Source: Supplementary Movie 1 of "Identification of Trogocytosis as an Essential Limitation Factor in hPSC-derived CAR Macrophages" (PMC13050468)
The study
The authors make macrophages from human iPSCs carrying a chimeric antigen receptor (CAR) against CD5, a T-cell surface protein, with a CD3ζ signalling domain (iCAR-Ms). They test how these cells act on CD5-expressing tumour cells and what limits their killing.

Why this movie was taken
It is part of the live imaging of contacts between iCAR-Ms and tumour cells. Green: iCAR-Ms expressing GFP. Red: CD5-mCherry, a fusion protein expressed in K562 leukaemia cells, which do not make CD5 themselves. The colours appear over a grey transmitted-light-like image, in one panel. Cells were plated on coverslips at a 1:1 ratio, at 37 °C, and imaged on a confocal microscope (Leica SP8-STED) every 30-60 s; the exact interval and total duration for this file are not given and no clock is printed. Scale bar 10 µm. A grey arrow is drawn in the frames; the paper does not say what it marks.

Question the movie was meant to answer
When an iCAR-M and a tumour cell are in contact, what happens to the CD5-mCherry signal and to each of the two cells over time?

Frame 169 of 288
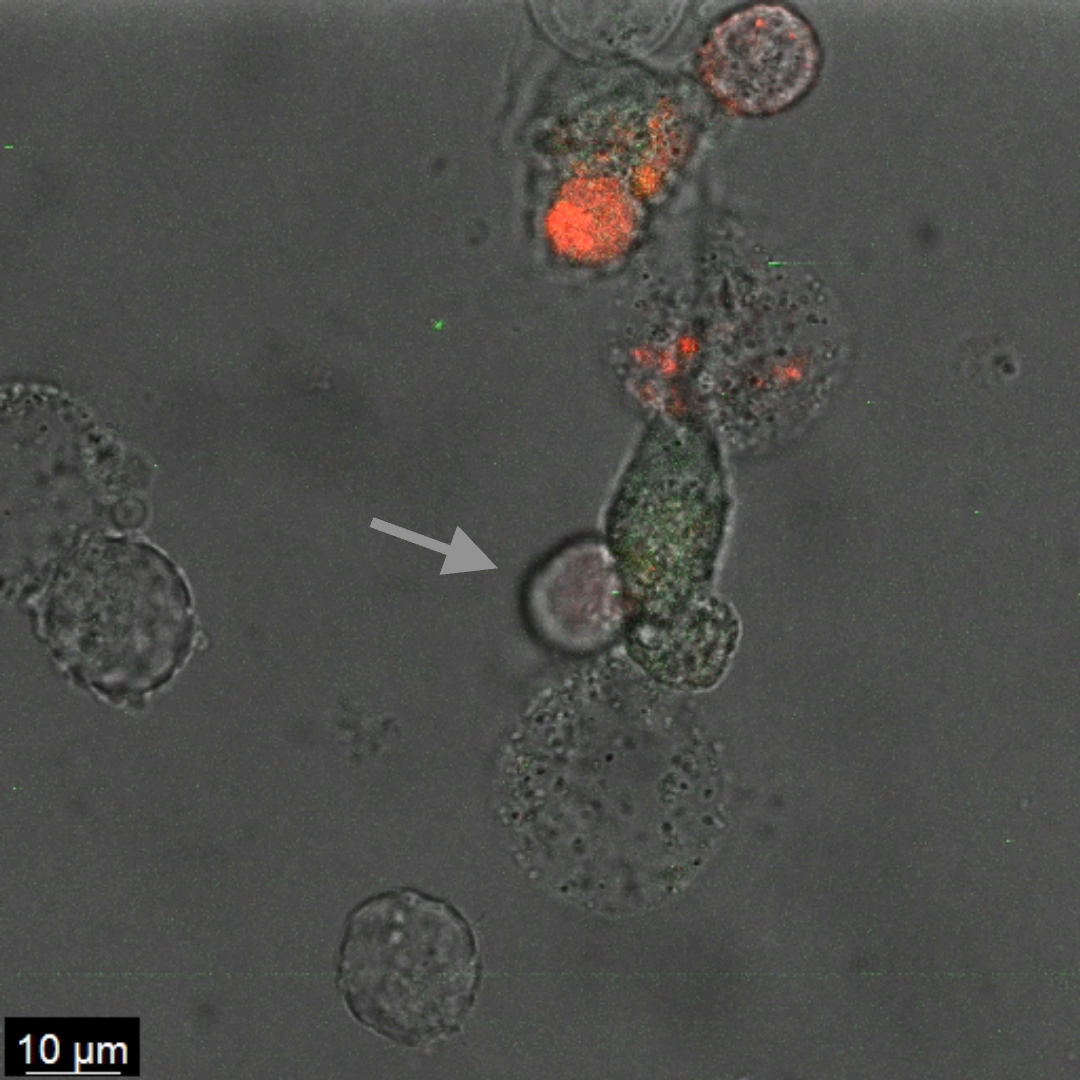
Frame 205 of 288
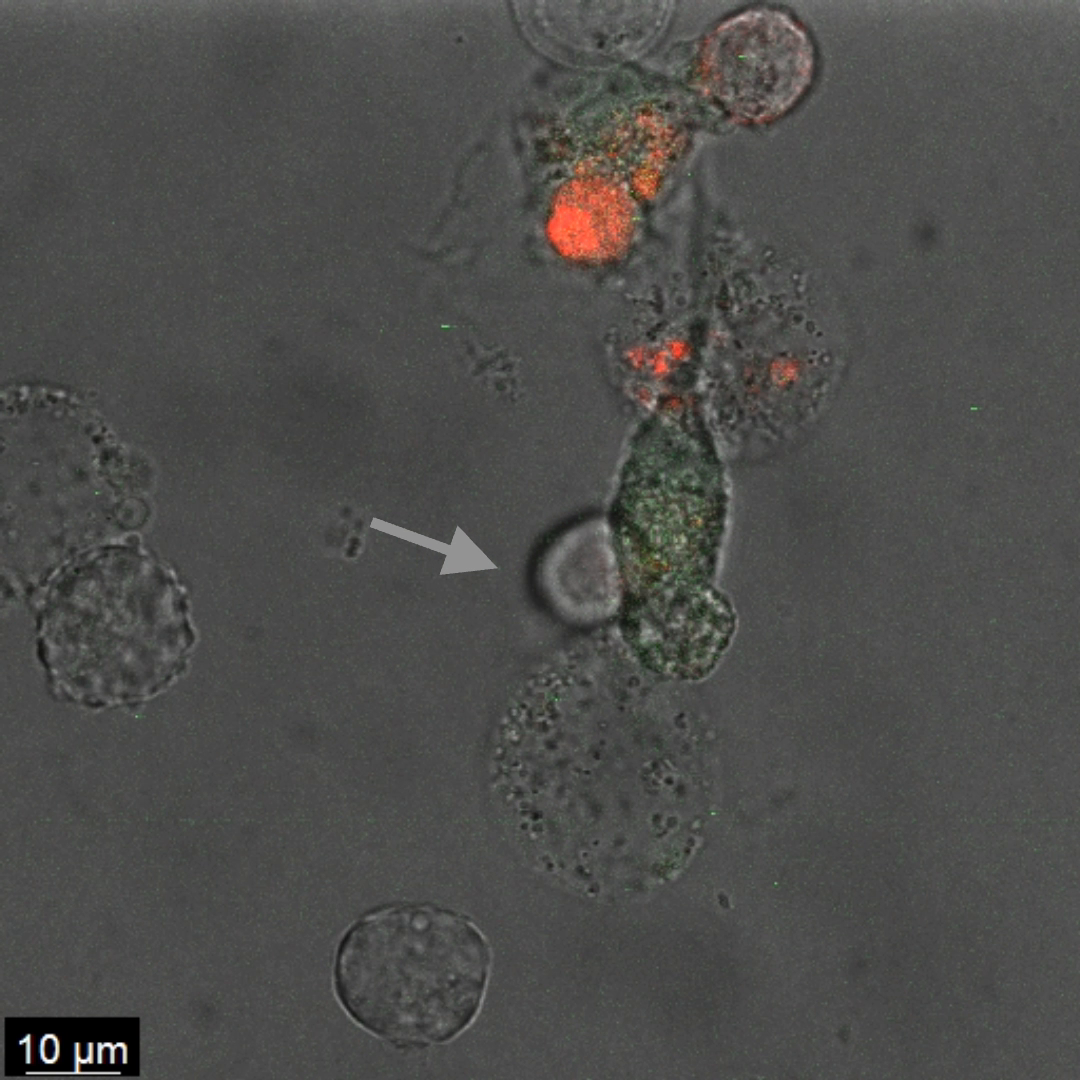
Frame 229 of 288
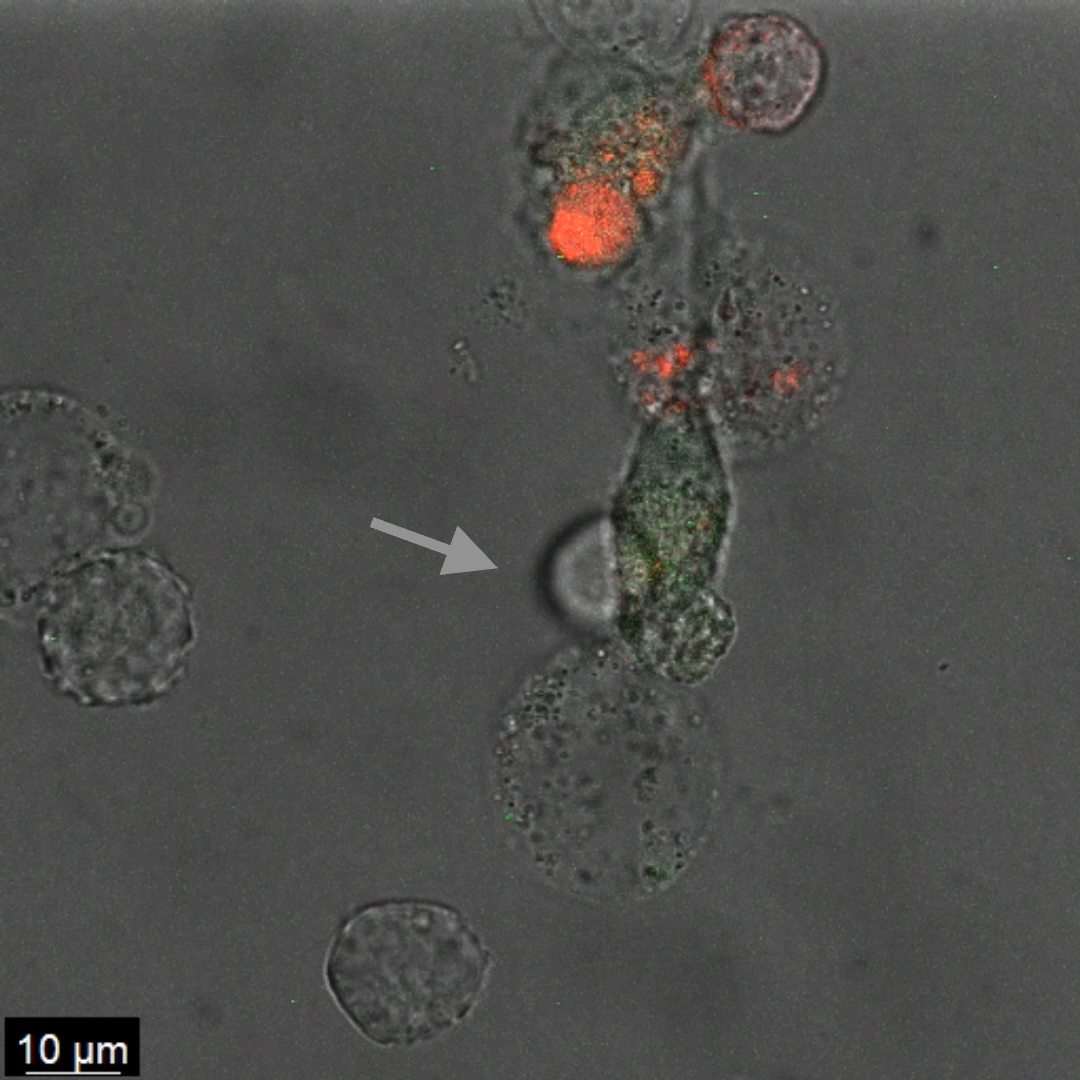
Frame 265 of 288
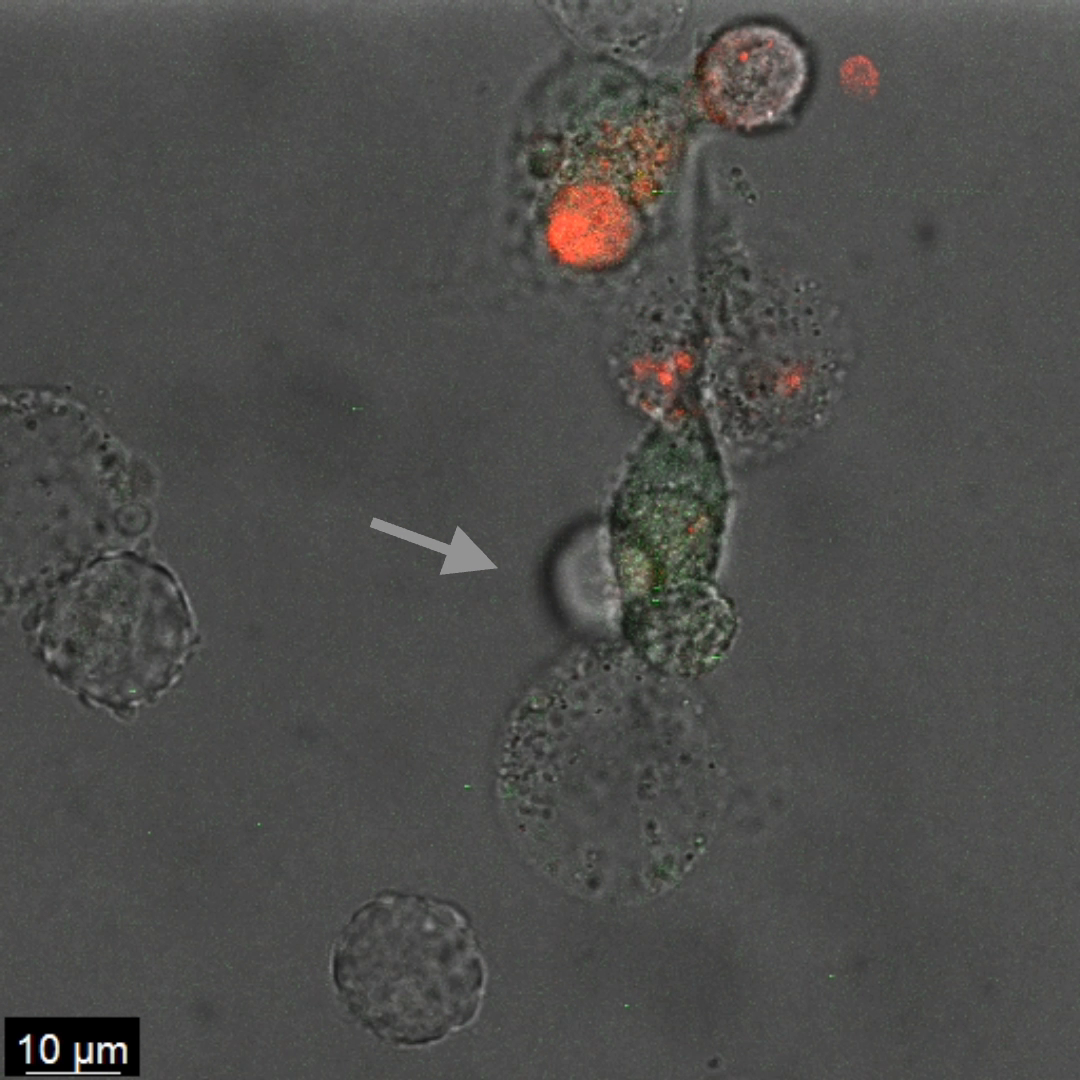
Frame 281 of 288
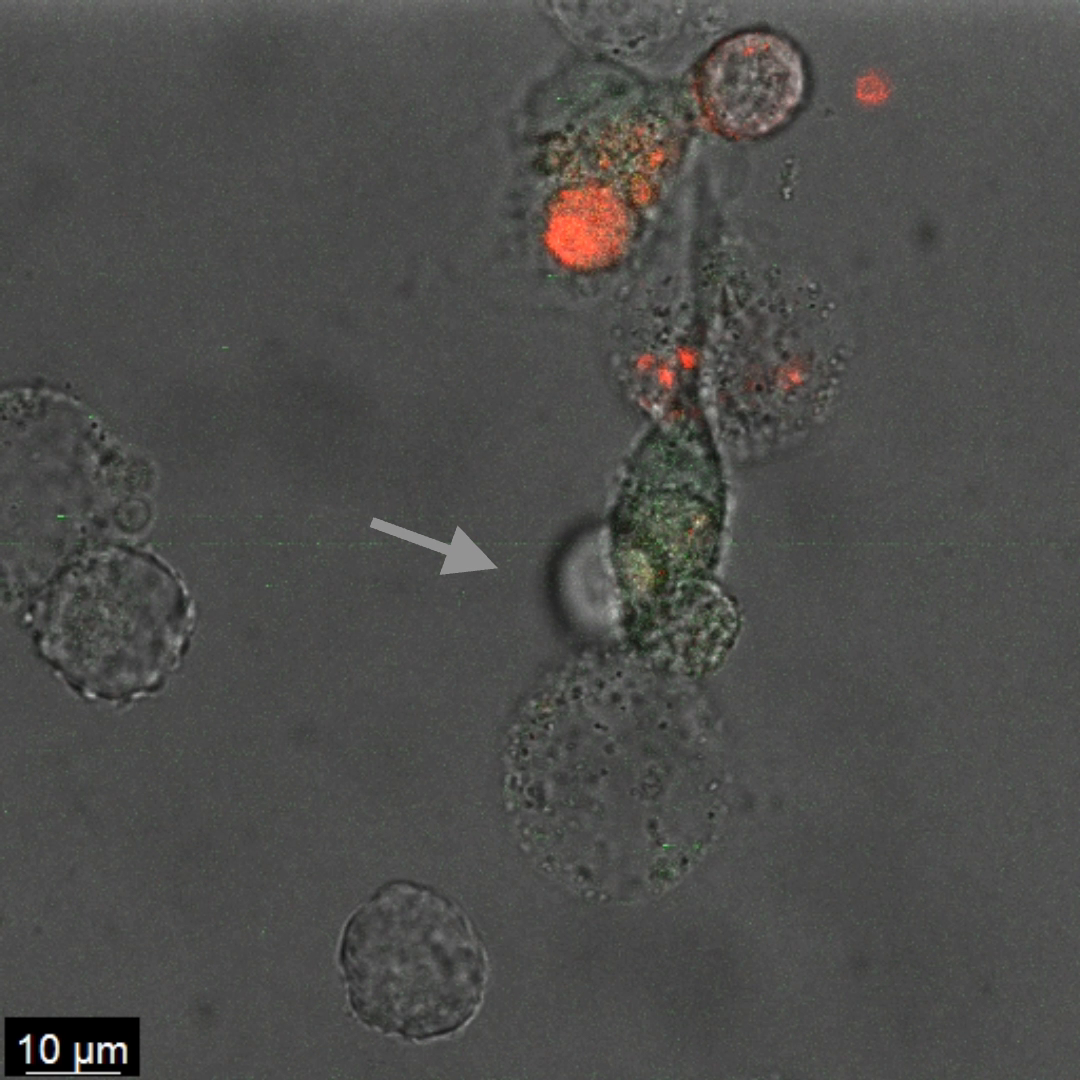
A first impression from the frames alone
A rounded patch with mixed mCherry and GFP signal forms behind the contact just after the target's last CD5-mCherry fading. Seen: orange to yellowish signal gathers on the macrophage side of the contact from about frames 193-217, becomes a distinct pale patch about 4 µm wide by frame 229, and persists to frame 281. It follows the fading of the target's rebound signal. Inference: it may be an uptake compartment holding several bites of CD5-bearing membrane, or a local bite in progress. It could also be the target's hidden contact face seen through the macrophage, or autofluorescent vesicles.

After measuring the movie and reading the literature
Pale patch probably target cell seen through macrophage
In one macrophage, the pale round patch that appears beside the target cell is best explained by the out-of-focus target overlapping it, while a weak, roughly equal rise in red and green light at that spot is real but unexplained.

Untested first: there is one image plane, no compartment marker and no detachment of the target, so neither depth nor cause can be settled. Everything below is one contact in one macrophage.

A macrophage carrying an anti-CD5 receptor touches a leukaemia cell whose red CD5-mCherry fades. The first reader saw a yellowish patch form on the macrophage side late in the movie and suggested an uptake compartment. The file holds 24 real images, each repeated 12 times. The patch is real: in 5 of 5 images from frame 229 its bright-to-dark contrast exceeds every control position in the same macrophage.

Its shape is best explained by the target itself. The target goes out of focus, with a bright interior and thick dark halo, and slides over or under the macrophage. A circle fitted only to the target's free side encloses the patch in all five late images, with the dark arc just inside the circle. Contrast grows with overlap width over the 14 measurable images (rho 0.66, p = 0.010), although successive images are not independent.

Several results go against this. A similar zone seen at frames 73-144 passes the control test in only 1 of 6 images; image 6 is strongly negative in spite of a wide overlap; image 18 is also negative; and the late arc is not exactly on the circle. The patch is thus stronger late than overlap width alone predicts, though focus also changed. I put overlap optics at about 0.7 for the pale appearance.

The orange spot on the rim is not new. It is followed in 20 of 20 images from frame 49 without growing and may be CD5-mCherry taken up earlier, which the paper already reports as trogocytosis (Figures 5H and S3D).

One signal remains. At the patch the red excess rises from 13 to 25 while discs elsewhere average about 5-7 and the visible target is almost dark. Green rises in step, 14 to 28, and R/G has no trend. CD5-bearing membrane arriving alone should raise red over green, because the GFP is separated from the receptor (inference). Thickness, focus or mixed granules fits better, but uptake is not excluded (about 0.2).

The patch appears in 0 of 2 other movies, judged by eye. The nearest work I opened describes puncta near macrophage contacts and later large vacuolar collections (PMC3022012). Nothing new is established here. A z-stack with a lysosome marker would decide the residual signal; as it stands this is probably an overlap artefact over ordinary uptake.

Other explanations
1. Uptake compartment with several bites (about 0.2 as cause of the late colour rise). For: patch red doubles while the visible target is at 1.3-2.6 in images 19-24; mean red of the whole macrophage mask is slightly higher late (6.9-8.7 in images 20-24, 5.5-7.5 in 7-12), though that mask includes the patch; the contrast is much stronger late than early, as a new structure would give. Against: green rises in step and R/G has no trend; GFP is P2A-linked to the CAR and expected to be cytosolic (inference); no bounded compartment is resolved.
2. Local bite or partial cup (about 0.1). For: overlap widens from 24 to 65 px in images 17-24. Against: a similar 50-56 px overlap in images 6-9 reversed; no GFP rim seen.
3. CD5 on the target's hidden contact face (about 0.1). For: right place. Against: green rises too and the visible target is nearly dark.
4. Mixed or autofluorescent granules, thickness or focus (about 0.6). For: parallel channels. Against: iMACs in movie 3 show almost no red granules, though display and GFP level differ.
5. Bleaching or gain step. Against: globe and macrophage controls are stable.

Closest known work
Nearest: PMC3022012 (opened at passages): RAW macrophages take rituximab from Ramos cells as submicron puncta near the contact, later seen in large vacuolar compartments. Same: puncta near a contact, then larger collections. Differs: antibody-driven and label-specific; here red and green rise together.
PMC12716991 (opened at passages): small punctate trogocytic bites against whole-target phagocytosis; antibody-opsonised targets.
PMC13253326 (opened at passages): macrophages pull target protrusions in and form submicrometre vesicles that then move in the cytoplasm; far smaller than this patch, cytosolic cargo.
PMC13079925 (opened at passages): Rac-enhanced nibbling by fly border cells, with CAR-M relevance; no such patch in the passages.
PMC13050468 (source, opened).
Left as new: nothing established; only an unexplained two-channel rise in one cell.

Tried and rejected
First circle fit started at the wrong place and was redone. A first control-position test gave no output and was rerun in cropped form; it weakened my earlier claim that the patch was fully present at frames 73-144 (1 of 6), which is narrowed here. Bleaching or gain: rejected. Grey multiplying colour in the overlay: not supported. Diffuse residual target signal as the late red: rejected. Red-specific accumulation: no trend in R/G, with the caution that overlay colours, not raw channels, were measured and green streaks touch image 23.

